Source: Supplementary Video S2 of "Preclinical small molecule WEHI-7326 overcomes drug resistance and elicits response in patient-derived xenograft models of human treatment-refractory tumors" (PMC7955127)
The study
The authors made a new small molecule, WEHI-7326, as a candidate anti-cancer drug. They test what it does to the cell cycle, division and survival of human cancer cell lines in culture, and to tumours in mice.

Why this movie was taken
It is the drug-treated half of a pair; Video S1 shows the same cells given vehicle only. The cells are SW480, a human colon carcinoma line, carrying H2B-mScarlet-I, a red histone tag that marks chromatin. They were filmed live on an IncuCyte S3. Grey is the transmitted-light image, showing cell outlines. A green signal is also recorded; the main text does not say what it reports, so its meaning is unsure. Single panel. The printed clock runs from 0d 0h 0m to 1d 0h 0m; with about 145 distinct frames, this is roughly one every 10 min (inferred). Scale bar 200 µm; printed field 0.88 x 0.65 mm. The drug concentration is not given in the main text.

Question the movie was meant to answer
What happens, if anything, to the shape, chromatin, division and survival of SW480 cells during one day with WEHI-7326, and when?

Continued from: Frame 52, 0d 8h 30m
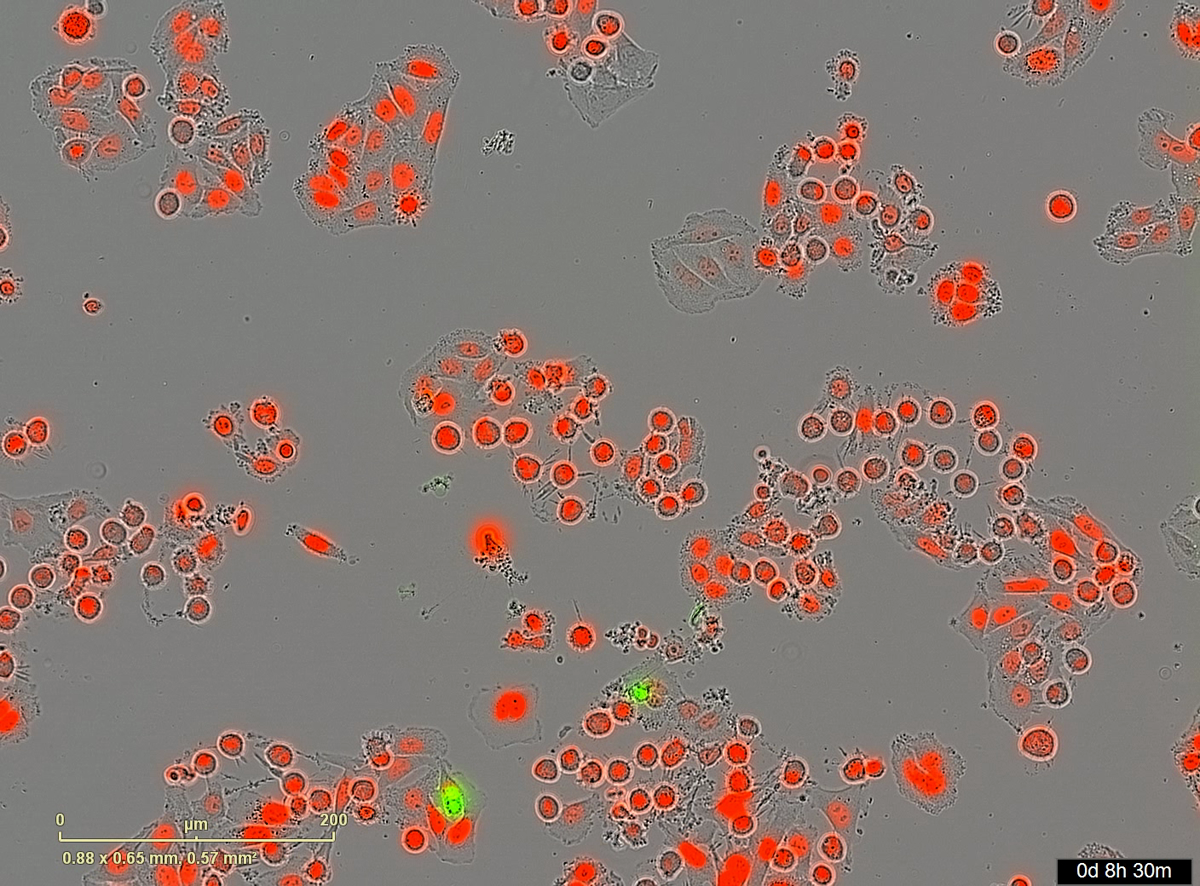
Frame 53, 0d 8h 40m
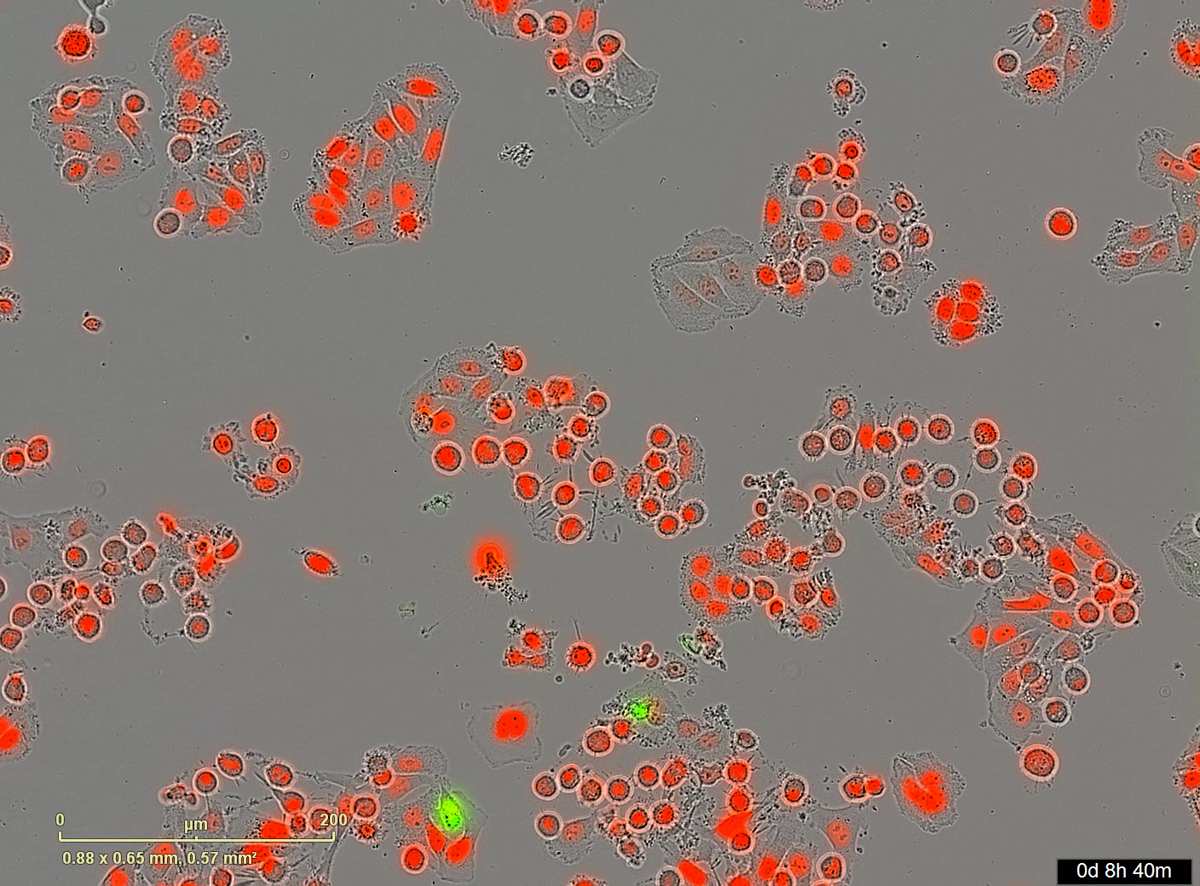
SW480 cells show little overall change in these ten minutes: the arrest holds, with mitotic entry still under way and a few cells losing their round form. The isolated spindle-shaped cell between the left cluster and the central island draws in both ends and becomes a short oval, probably the start of mitotic rounding. The spheres of the central island and the right island's upper row stay round, some with retraction fibres, and I see no convincing anaphase.

Other cells are changing state. In the left cluster, the respread cell stays flat with its single H2B mass, while its H2B-bright neighbours turn from folded and ring-like to elongated and irregular; since the first cell was just as ragged before it flattened, they may also be slipping rather than dying. In the clump bridging the central and right islands, one sphere becomes smaller and angular, while clustered vesicles spread out at the clump's upper edge. Shrinkage and blebbing there would fit apoptosis after prolonged arrest, but a ten-minute change cannot settle it. None of these cells clearly gains the undefined signal, which stays strong only in the same two bodies, so it does not report this early loss of shape.

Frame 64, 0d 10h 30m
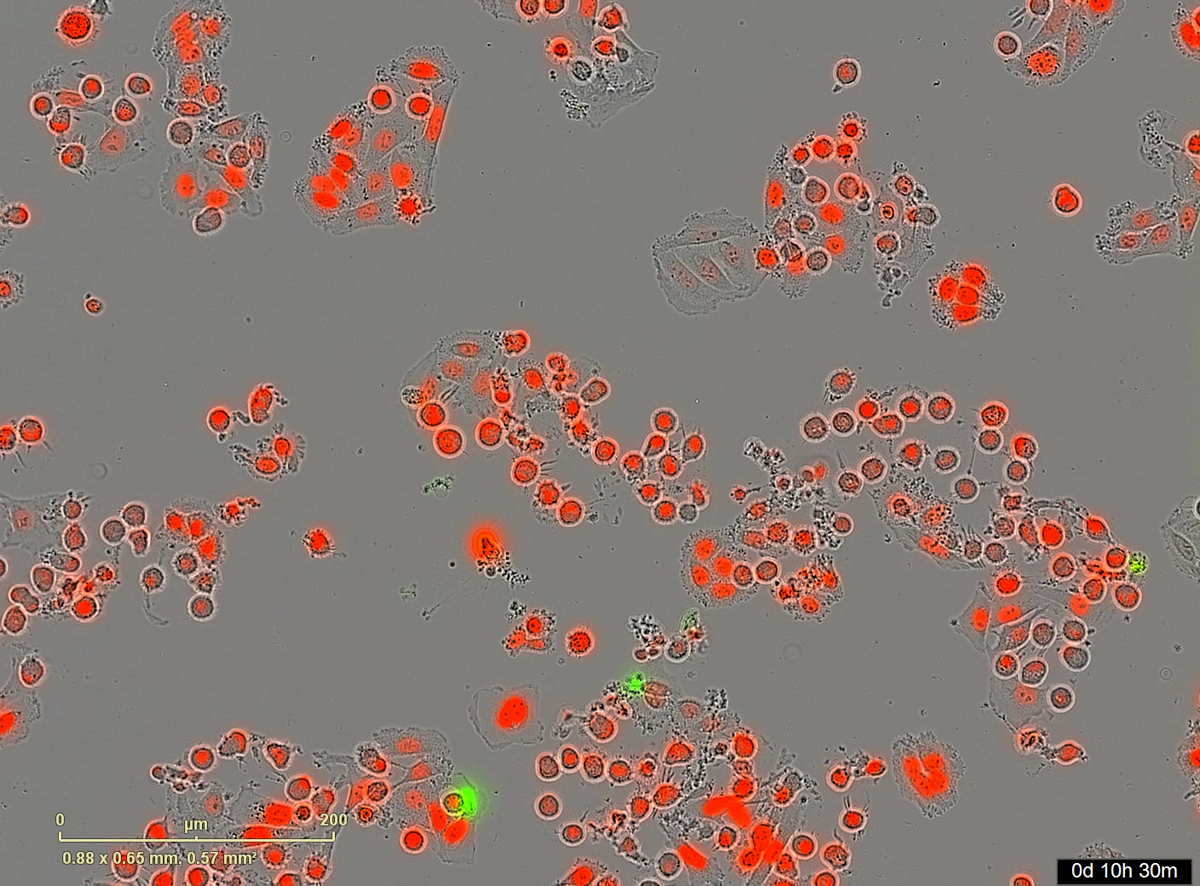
Entry into mitosis continues, but long-arrested SW480 cells now begin to lose their spherical form, and two outcomes are visible: breakup and slippage. In the central island, a sphere held for about five hours becomes lobed around 9h 20m, branches by 9h 50m, then breaks into irregular, H2B-containing pieces. The large, probably binucleate sphere at the right island's lower tip, round since 4h 0m, lengthens at 10h 0m, pinches into two H2B-containing parts at 10h 10m and lies as two ragged bodies by 10h 30m. Neither leaves spread daughters, so death after hours of arrest, or abnormal furrowing after slippage, fits better than normal division. Probably waning cyclin B or Mcl-1 sets each cell's limit; the movie cannot show this.

In the left cluster, two more of the ragged H2B-bright cells flatten by 10h 30m, each with one nucleus, joining the earlier escapee. So raggedness there was a stage of undivided exit.

Meanwhile two cells of the flat upper-left island round by 9h 20m. The isolated spindle-shaped cell is a sphere by 9h 0m and, apart from surface blebs, stays round with compact H2B at 10h 30m, which supports my mitotic reading.

A granular, shrunken body at the right island's edge newly gains the undefined signal, partly reviving its reading as a death marker, although other fragmenting cells lack it.

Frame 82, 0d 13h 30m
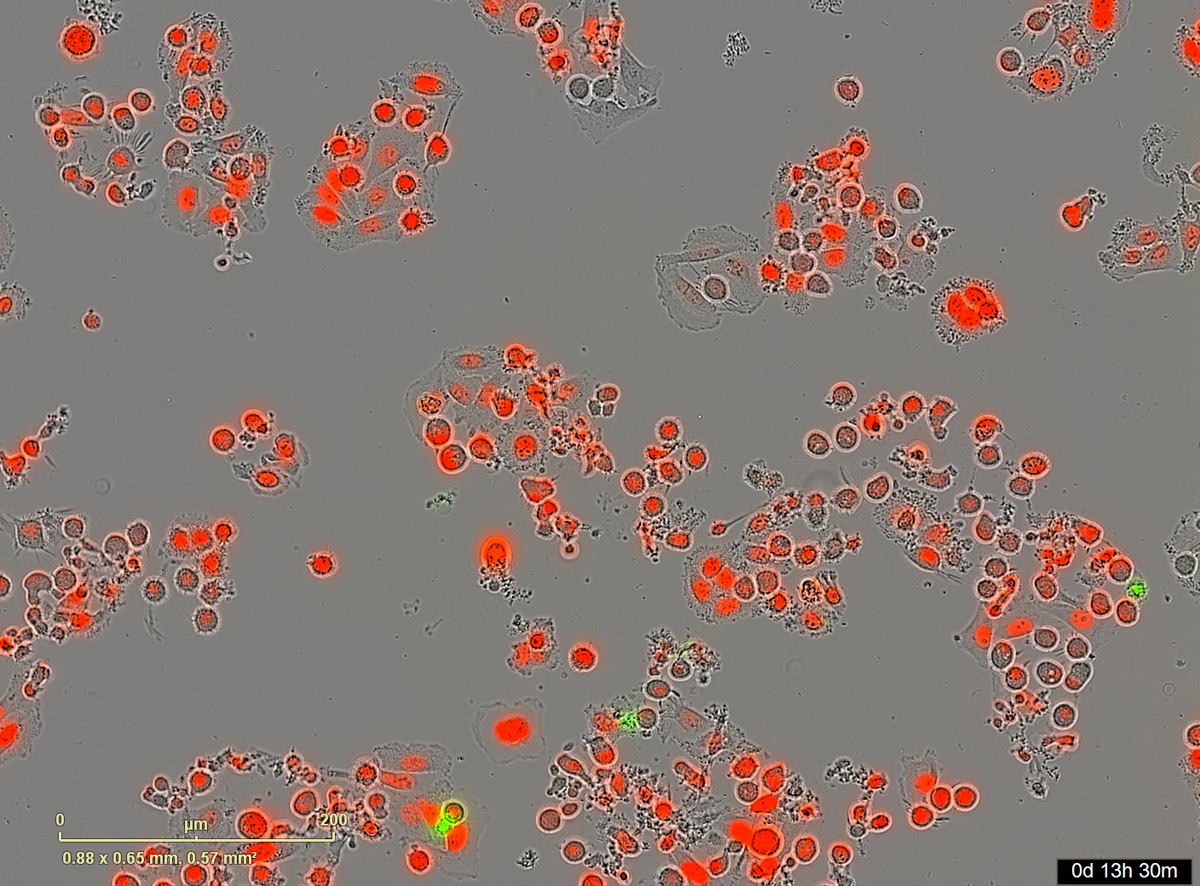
SW480 cells are now leaving arrest mainly by breaking up, while others are still entering it. Along the large lower island, a row of spheres intact at 11h 0m becomes irregular by 12h 0m and ends among granular fragments. A trio below the central island lengthens from around 12h 0m; by 13h 30m two are misshapen and the third has budded off an H2B-containing lobe. No pairs of spread daughters replace the lost spheres, so this fits death during or after prolonged mitotic arrest, probably apoptosis as survival proteins decay (Mcl-1 decay acts this way in taxol-arrested cells, PMC4868679); slippage of distorted cells remains possible. In the left cluster the escaped cells stay flat, each with one nucleus, so undivided exit there has lasted.

Limits differ between cells: several spheres in the right island's upper row survive beyond seven hours while neighbours become angular or fragment.

Meanwhile an isolated flat patch of four nuclei, with boundaries showing between them, yields three spheres between 11h 30m and 12h 0m, while the fourth cell stays spread; they are probably closely packed sisters entering mitosis nearly together. The upper-left island gains more spheres, and one rounds within a pale flat island by 13h 0m. The notched-nucleus cell stays flat.

No newly fragmenting cell clearly gains the undefined signal, so it is not a general death marker here.

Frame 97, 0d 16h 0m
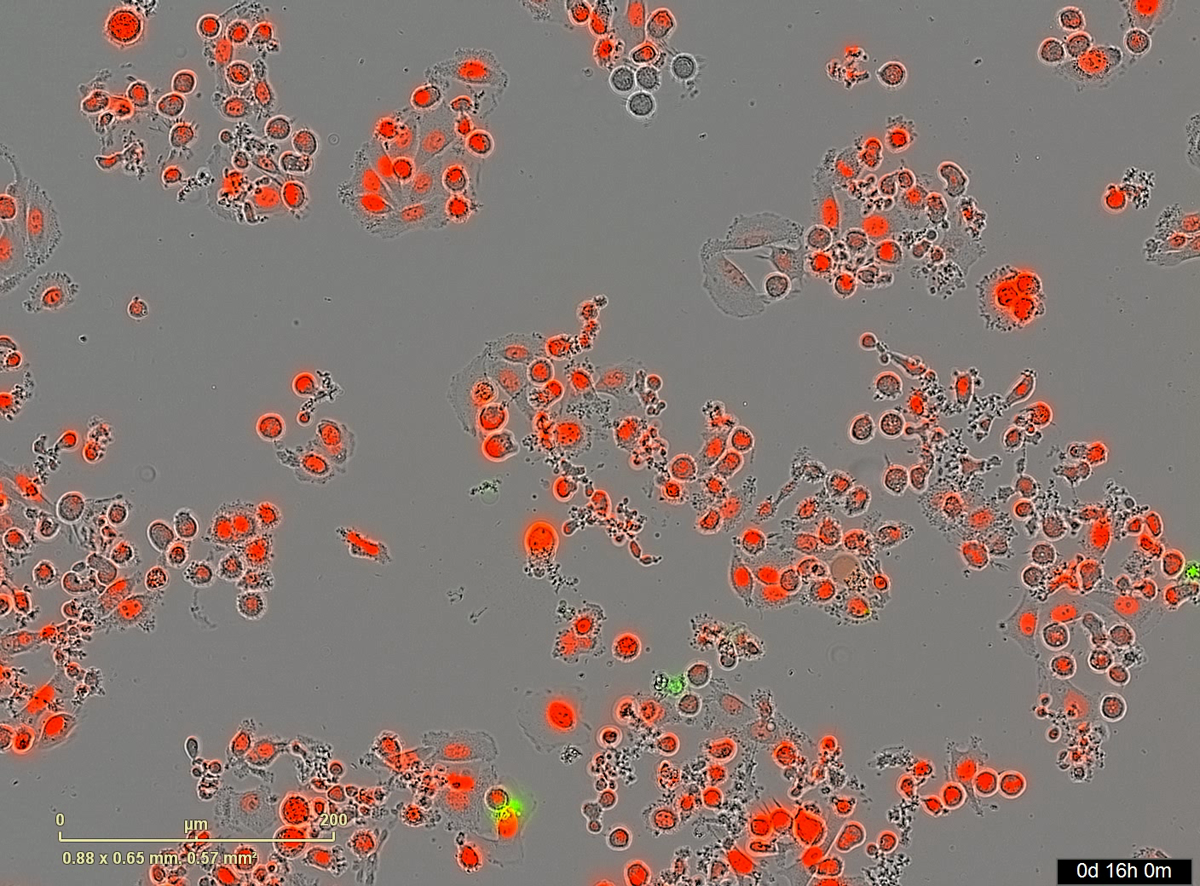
SW480 cells are now dying in mitosis, or soon after it, faster than new cells round up. Much of the right island's upper row gives way to elongated bodies and vesicle clusters, although several spheres there persist. At the large lower island's left edge, spheres stretch out around 14h 0m to 14h 20m, then bead into fragments. Such collapse fits apoptosis, probably with caspase-activated ROCK driving contraction and blebbing. A smooth, pale, swollen body in the central-right clump may be a cell losing membrane integrity.

One cell instead slips out. The isolated cell between the left cluster and central island, round for over five hours, turns ragged by 14h 50m and elongates. Its H2B forms two linked lobes at 15h 40m, but by 16h 0m they are one smooth mass and the cell edge is spreading again. It has re-adhered without dividing, so it is probably tetraploid.

Late entry continues: at the top, flat H2B-poor cells become spheres, making four by about 15h. The rounded cell in the pale flat island has held for about three hours, so the block still acts on late entrants.

The undefined signal stays confined to a few granular bodies. Beside one sphere, it now lies clearly outside that cell, so it may mark adjacent debris.

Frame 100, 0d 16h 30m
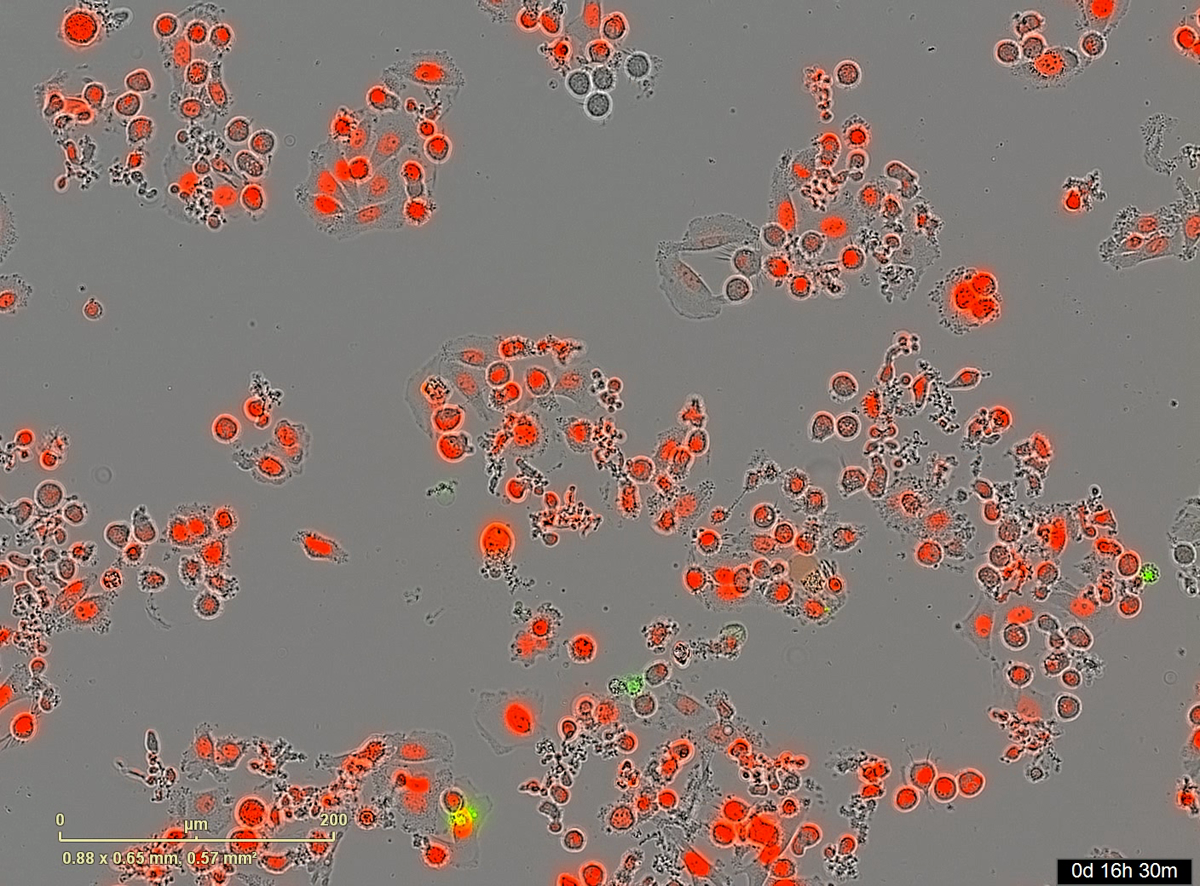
SW480 cells are still dying out of arrest while late entrants go into it, and both processes run within this half hour. In the clump beside the pale flat island, an intact H2B-positive cell becomes a string of beads between about 16h 10m and 16h 20m. Below the central island, a beaded string bunches into blebs, then pushes out short processes, so these remnants are still contracting. That fits apoptosis, probably actomyosin-driven blebbing; after hours of arrest, breakup itself takes minutes.

Entry continues: a second cell in the pale flat island rounds beside the sphere held since about 13h, and a spiky spread cell at the right end of the large lower island, the one that stayed flat when its three neighbours rounded, becomes a sphere trailing retraction fibres. I see no convincing anaphase.

The isolated cell that slipped out of mitosis keeps re-adhering: it is broader and spindle-shaped, with one smooth oval nucleus. A swollen body shed from a fragmenting cluster carries the undefined signal faintly, perhaps late membrane failure, but most fragments remain negative.

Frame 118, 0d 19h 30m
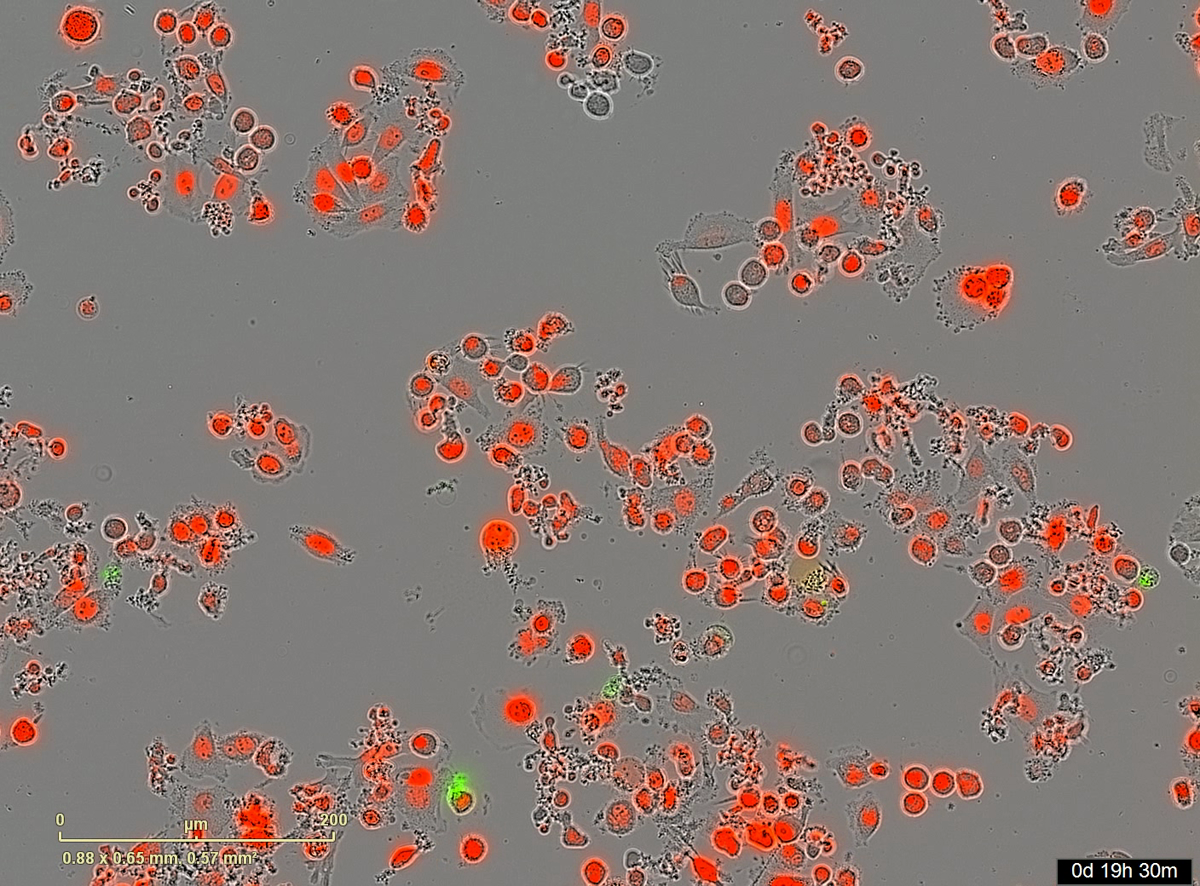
SW480 cells continue to die out of arrest, late entrants still join it, and another cell slips out alive. Along the lower lobe of the right island, most of a column of spheres becomes fragments. Of the four H2B-poor spheres at the top, the first, round since about 6h, and the second, round since about 12h 30m, lengthen and fragment from about 18h, after roughly twelve and six hours. A later one loses its round outline after about four hours, and one stays smooth. The row of four beside the large lower island holds throughout, again showing cell-specific limits.

Entry continues: adjoining flat, H2B-bright cells in the central-right clump round between about 17h 30m and 18h 30m, trailing fibres, and several upper central-island cells follow.

Between the right island's lobes, a former sphere that has been ragged since about 12h 30m flattens by 18h 30m with one broad nucleus. With the isolated cell, still spread, it suggests cyclin B can fall below the level needed to hold mitosis before death signals win; in other arrested lines these two processes compete independently (PMC3006339). I see no convincing anaphase.

In the left cluster, a corpse balloons between 16h 50m and 17h 10m, then within ten minutes collapses, loses its H2B and gains the undefined signal. That order fits membrane rupture well after death, and most fragments remain negative.

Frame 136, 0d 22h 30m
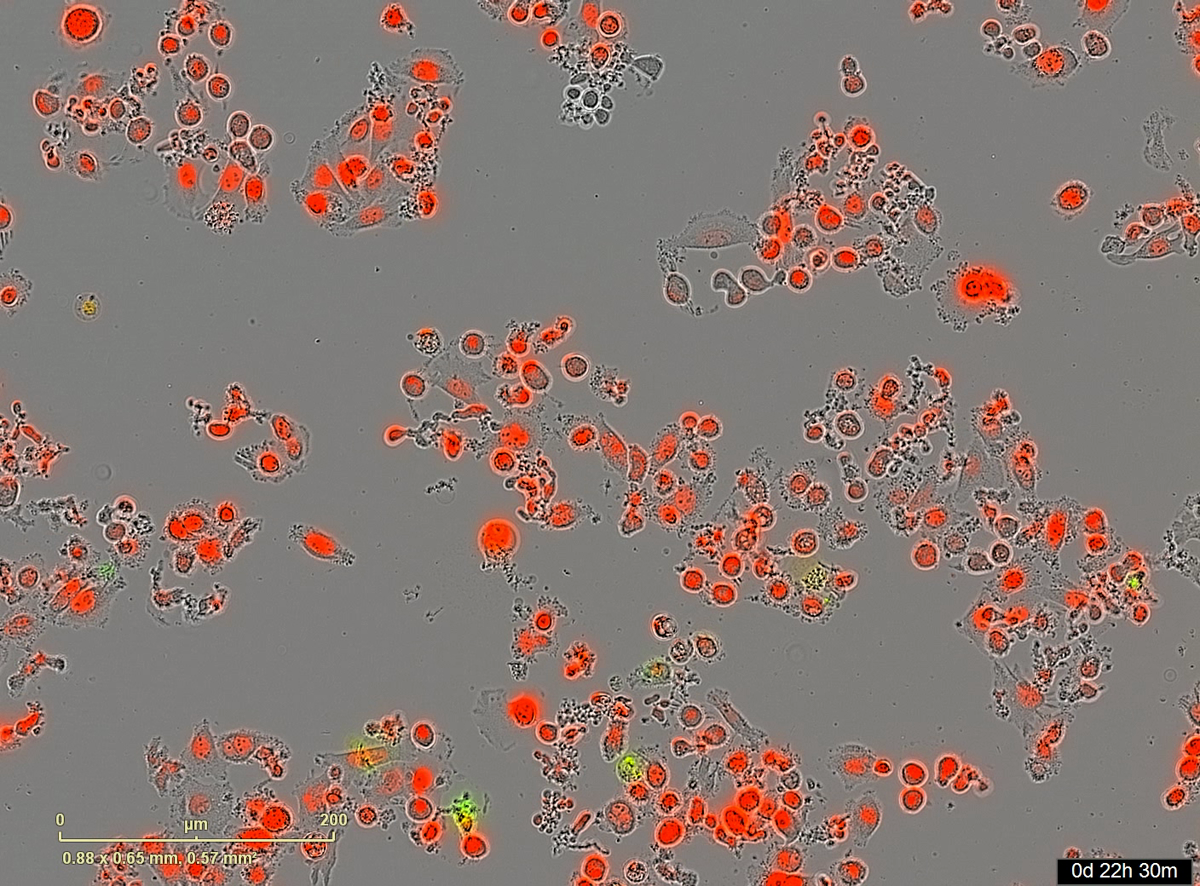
Death out of arrest continues, but late signs of survival are also clearer. The long-lived row of four beside the large lower island loses a member, round since about 12h, which breaks into beads by 22h 30m. Below the central island, the lone cell that rounded at 5h 50m becomes lobed around 21h, after about fifteen hours, and is irregular and fragmenting by 22h 30m. The last smooth H2B-poor sphere at the top also collapses.

From the ragged group below the central island, a flat cell with an oval nucleus emerges by about 20h 30m and stays spread. In the upper-left island, a body that is ragged at 21h 30m lies flat with one H2B mass by 22h 30m. Both probably slipped out undivided, like the isolated elongated cell, which remains spread. An isolated sphere near the top becomes two unequal lobes by 22h, probably blebbing or abnormal furrowing. Late rounding continues in the pale flat island.

In the large lower island, a pale body swollen since about 19h gains the undefined signal gradually from 20h. In the lower-left island, another swollen body loses its outline within ten minutes as the signal appears at 20h. Swelling before signal again favours late membrane failure over an early death marker.

